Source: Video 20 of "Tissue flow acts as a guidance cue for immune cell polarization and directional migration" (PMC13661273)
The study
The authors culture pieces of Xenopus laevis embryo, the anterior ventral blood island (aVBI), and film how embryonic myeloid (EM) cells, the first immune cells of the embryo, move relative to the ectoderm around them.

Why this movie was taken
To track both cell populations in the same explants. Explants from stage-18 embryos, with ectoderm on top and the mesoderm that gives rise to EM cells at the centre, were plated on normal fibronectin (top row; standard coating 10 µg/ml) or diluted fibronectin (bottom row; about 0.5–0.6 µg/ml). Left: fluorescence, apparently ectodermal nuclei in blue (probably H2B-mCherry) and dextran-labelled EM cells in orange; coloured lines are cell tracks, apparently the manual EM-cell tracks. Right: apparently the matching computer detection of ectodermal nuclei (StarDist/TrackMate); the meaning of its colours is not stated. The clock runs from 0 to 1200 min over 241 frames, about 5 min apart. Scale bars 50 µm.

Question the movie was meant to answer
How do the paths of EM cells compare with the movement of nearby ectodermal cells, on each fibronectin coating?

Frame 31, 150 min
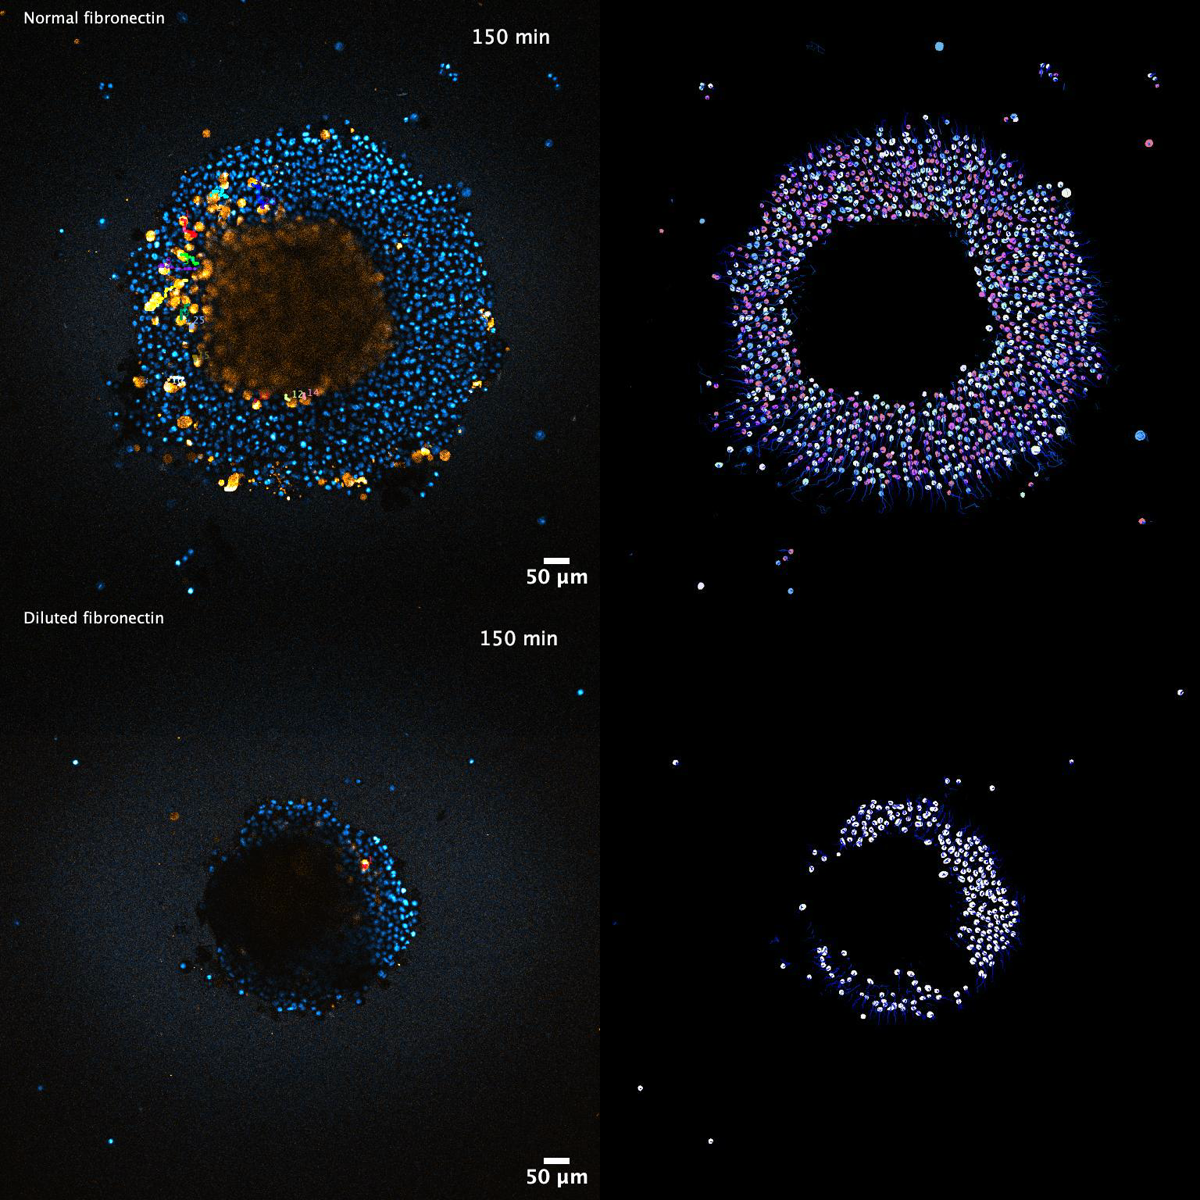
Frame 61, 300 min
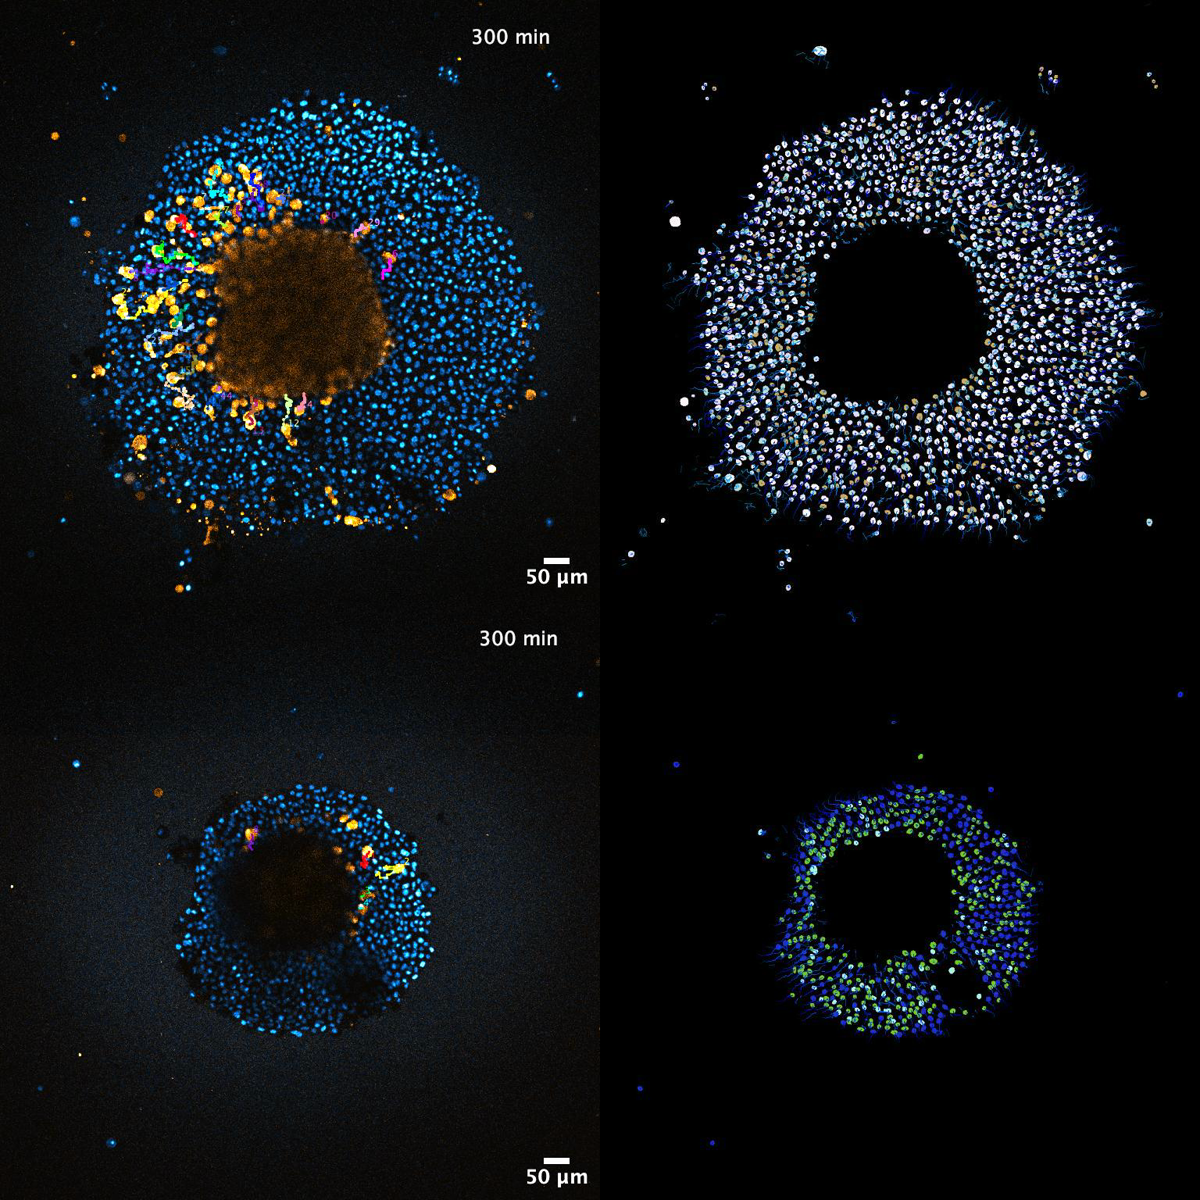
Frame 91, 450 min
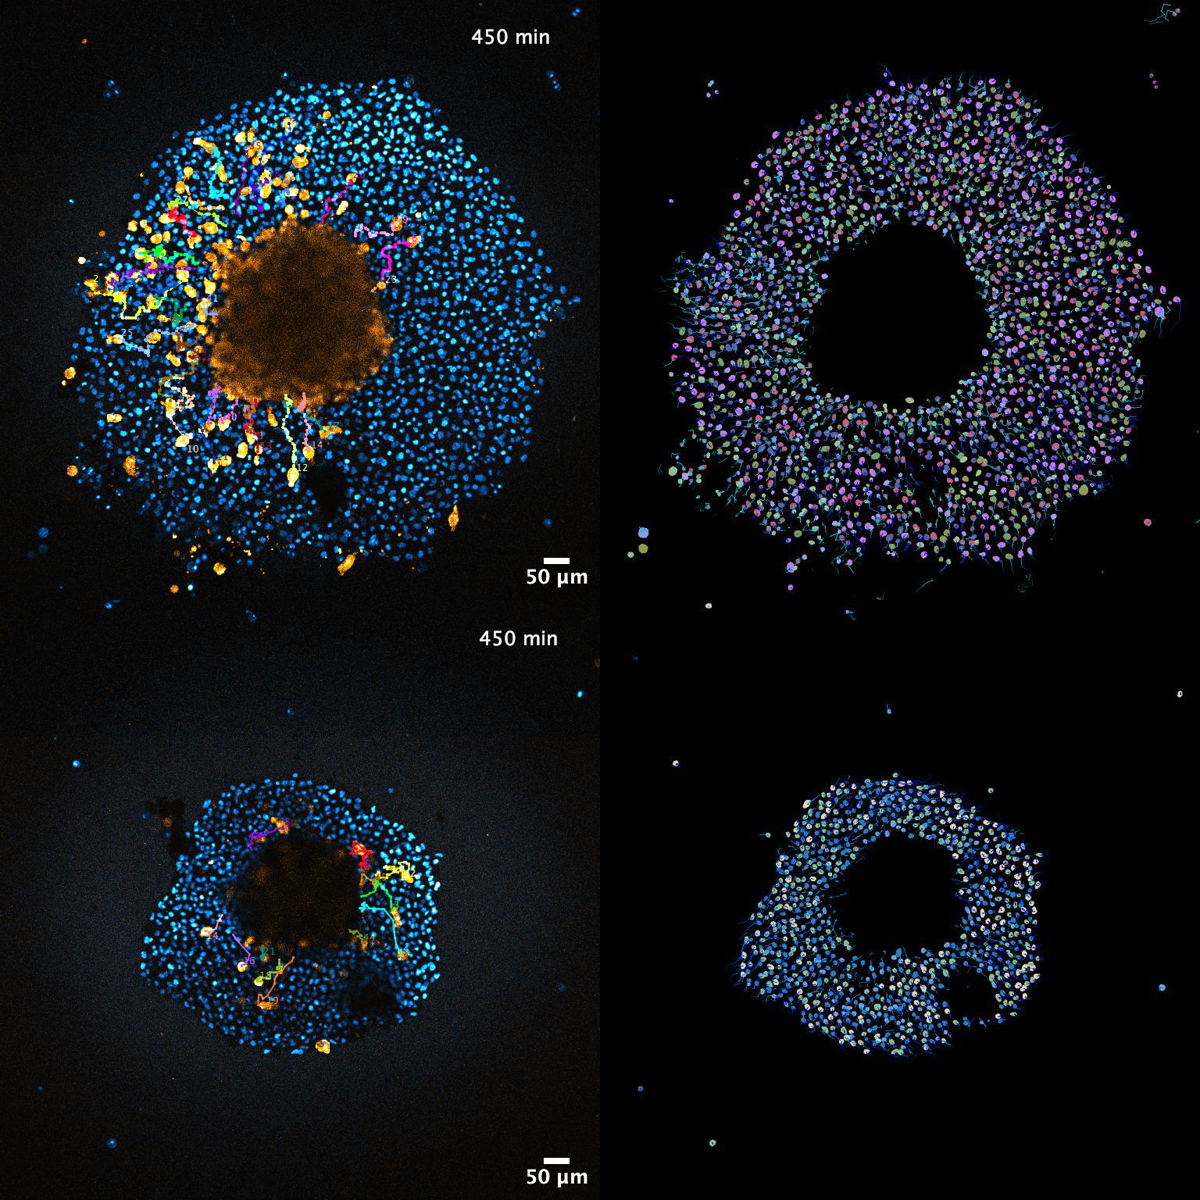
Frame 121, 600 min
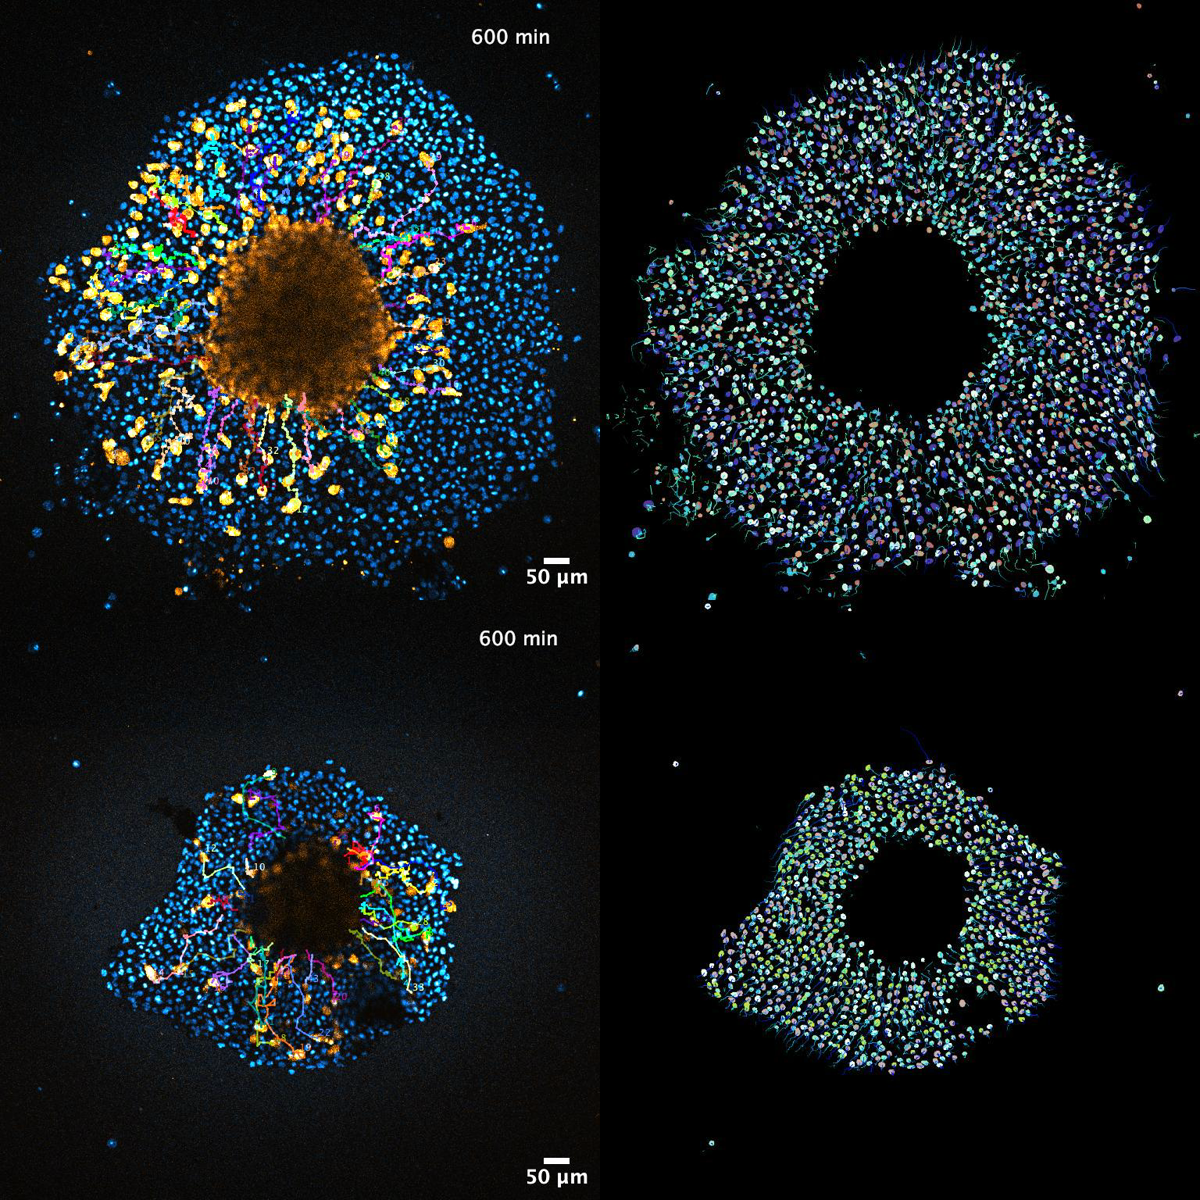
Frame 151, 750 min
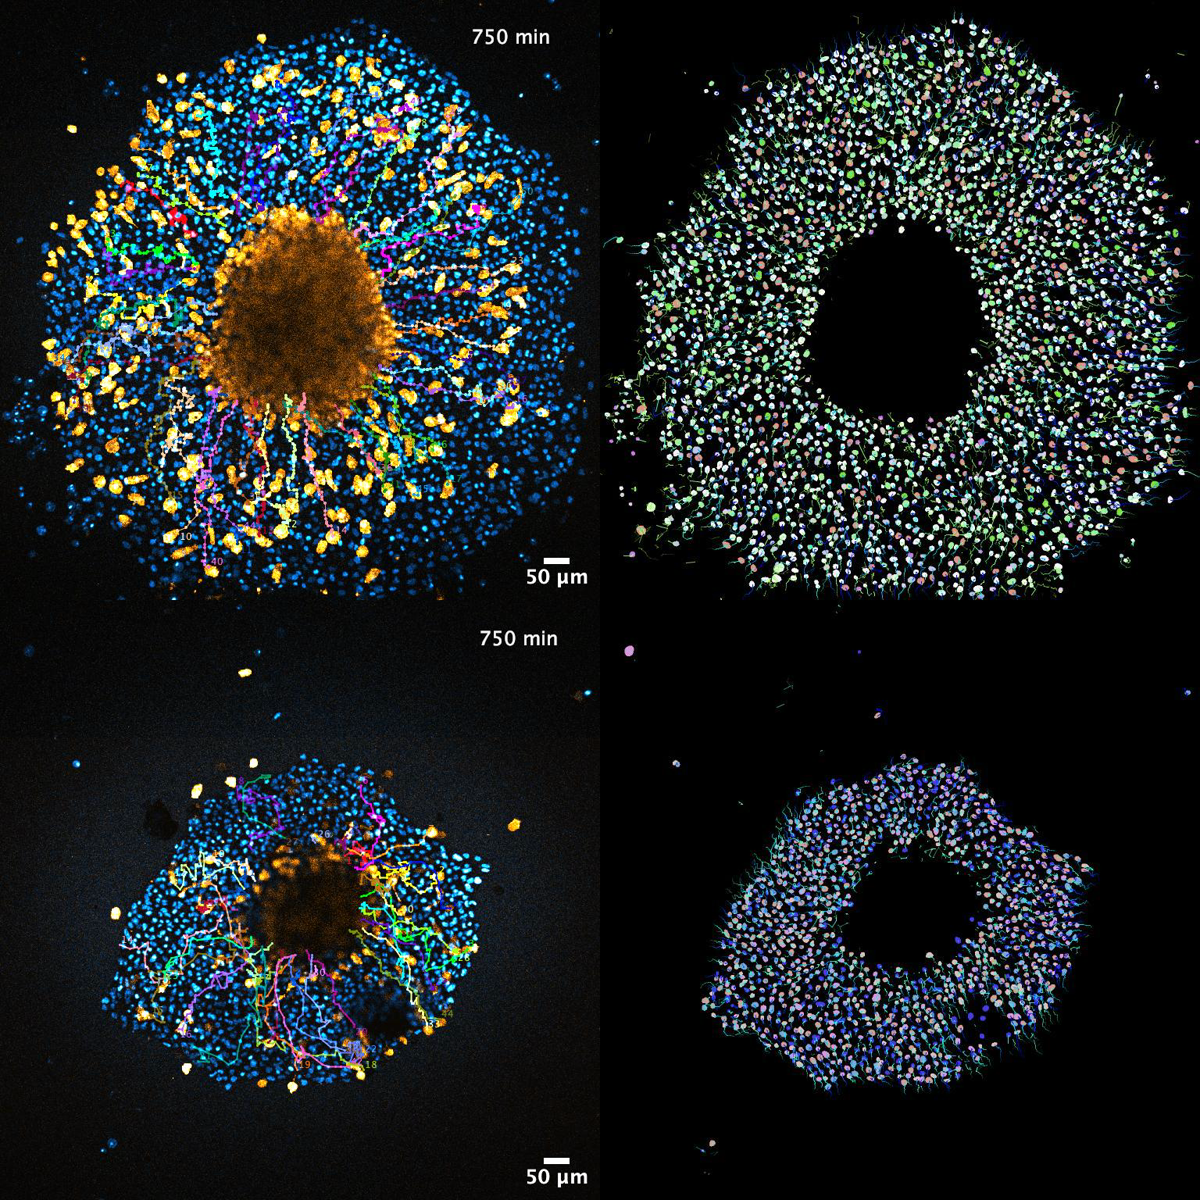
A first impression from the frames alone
Late-released EM cells travel straight and radially, while early-released cells leave knotted, looping paths. Seen: tracks begun on the first flank (about 65-150 min) stay bent, crossed and compact for hours. One stays a tight knot from about 150 min into the final third of the movie. Tracks begun on the opposite flank after about 525 min become long, nearly parallel radial lines within 200-300 min. Ectodermal flow was slower by then, so stronger sheet drift does not readily explain the straighter paths. Inference: EM motility may mature with time from short, poorly persistent steps to persistent crawling, or local conditions may set persistence. Crowding may matter, since the first flank is densely filled and the late flank was empty. The notes treat release timing and track shape separately; a link between release time and persistence would be new information.

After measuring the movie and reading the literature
Late-escaping immune cells' straight paths: a passing side difference
In one frog-tissue culture, immune cells escaping later on one side ran straighter outward than those on the side that opened first, but the difference lasted only a few hours and five other cultures showed no consistent rule that later cells travel straighter.

Embryonic myeloid (EM) cells leave a mesodermal core and crawl outward in spreading ectoderm. The first reader saw knotted tracks on the flank that releases first and straight radial tracks on the late flank, and proposed maturing motility or local conditions.

The missing tests come first. Flanks could not be compared at matched EM density, other explants have no sheet-flow subtraction, and nothing was grafted. The cause is untested.

The picture is visible in the drawn tracks. By eye, four left tracks advanced about 0.05-0.5 um/min and three right tracks, later, about 0.8-1.4. Only one of the four is a real knot, and it later ran outward. Tracking all detectable cells gives a narrower result. At 500-700 min right cells (17 tracks) were straighter than left cells (39 tracks), 0.77 versus 0.57, and moved outward faster relative to the sheet, 0.31 versus 0.06 um/min. Flow-subtracted straightness, the quantity the claim needs, overlapped: 0.74 [0.66-0.82] versus 0.64 [0.58-0.70]. Over 150 min, tracks starting then were equal (0.57, n=5; 0.56, n=17), and flank was not significant in the regression. Mean sheet flow was similar on both flanks at that time, although drawn overlays may bias it.

Release time does not explain this. By 700-900 min the right advantage was gone (0.50; 0.01 um/min). Left straightness never rose. Bottom tracks 12 and 14, present by 150 min, became straight. Of five other explants, late sectors were straighter in two (one clearly) and early sectors in three (one clearly).

Why the run occurred is open. Crowding has mixed support: cells with none ahead were straighter in four of five other explants, but after adjusting for clock only two of six explants excluded zero, and the right flank lost its advantage without getting denser near the core (2.5 then 2.2 neighbours). A clock-time effect also has something for it: flow-subtracted outward speed peaked at 500-700 min in three of four sectors. It then fell, and the left did not join in. A fixed regional difference cannot be excluded, and choice of hand-tracked cells probably enlarges the contrast.

The parts of the source paper that I read pool all cells; the Peer Review File was searched, the Reporting Summary was not opened and no figure images were available. The nearest other paper opened, on Drosophila hemocytes (PMC4398973), concerns dispersal by contact inhibition. What remains new is a transient side difference in one explant. I rate it low.

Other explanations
Crowding or first entry to empty ectoderm (about 20%). For: with no EM cell ahead vs six or more, straightness is higher in 4 of 5 other explants (0.75 vs 0.60, 0.61 vs 0.57, 0.70 vs 0.57, 0.70 vs 0.58) and in the main one (0.69 vs 0.58); not in stage 14-15 (0.64 vs 0.65). Flow-subtracted straightness falls with local density (-0.044 [-0.078,-0.009]). Against: adjusted for clock, the effect on straightness excludes zero in only 2 of 6 explants, and has the opposite sign in the diluted one (+0.018 [-0.007,0.042]). In the main explant raw straightness is unclear (-0.024 [-0.060,0.016]) and flow-subtracted radial speed tends to rise with density (+0.039 [-0.002,0.079]). The right flank lost its advantage without becoming denser near the core (2.5 neighbours at 500-700, 2.2 at 700-900). At 900-1200 min crowded cells moved slightly farther (net 0.27 vs 0.20). Linking errors in dense areas can imitate the effect.

Clock-time change or motility maturation (about 20%). For: flow-subtracted radial speed peaks at 500-700 min in 3 of 4 sectors (right 0.31, bottom 0.20, top 0.17; top was 0.04 at 50-300), and tracks 12 and 14 change from knot to line. Right cells look elongated, early left cells rounder, by eye only. Against: it falls afterwards, straightness does not rise with clock in any of 6 explants (clearly falls in 4), and the left does not join in.

Fixed regional difference, e.g. embryo axis or unlabelled cells (about 20%). For: left low to 900 min. Against: right advantage disappears. Orientation unknown, untestable here.

Sheet drift alone (about 5%): similar mean flow on both flanks at 500-700 min, but the flow-subtracted straightness intervals overlap.

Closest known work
Nearest opened paper apart from the source: PMC4398973 (selected passages), Drosophila hemocyte dispersal by contact inhibition of locomotion. Same: embryonic macrophages dispersing, possibly by mutual repulsion. Different: another animal, no release-time comparison in the passages read, no spreading explant. Source PMC13661273 (opened in part): same explants, EM direction guided by ectoderm flow, cells pooled. Left as new: only the transient flank difference in one explant, cause untested; no collision or repulsion was measured. PMC11802916, PMC5695906, PMC4761371 and PMC13607135 seen only as search abstracts. Searches returned no Xenopus report of persistence against release time.

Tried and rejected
Recovering hand-drawn tracks by colour failed for most tracks; head positions were read by eye instead, and drawn-track straightness was not measured. First core masks were wrong, replaced; checks gave no result. Core masks from fluorescence failed in other explants, so ellipses were set by eye. Main-movie sector openings in a check are contaminated by rim debris (the bottom and left 'open' at 5-20 min), so its split is not used; for the record it reads early 0.74, late 0.67. Auto bottom tracks starting before 300 min look straightest (0.79, n=15) but may include rim debris, so they are not relied on. The diluted explant of Video 20 was only looked at: first right tracks 1 and 2 knotted, several later bottom tracks long. That visual echo favours the first reader and was not measured.

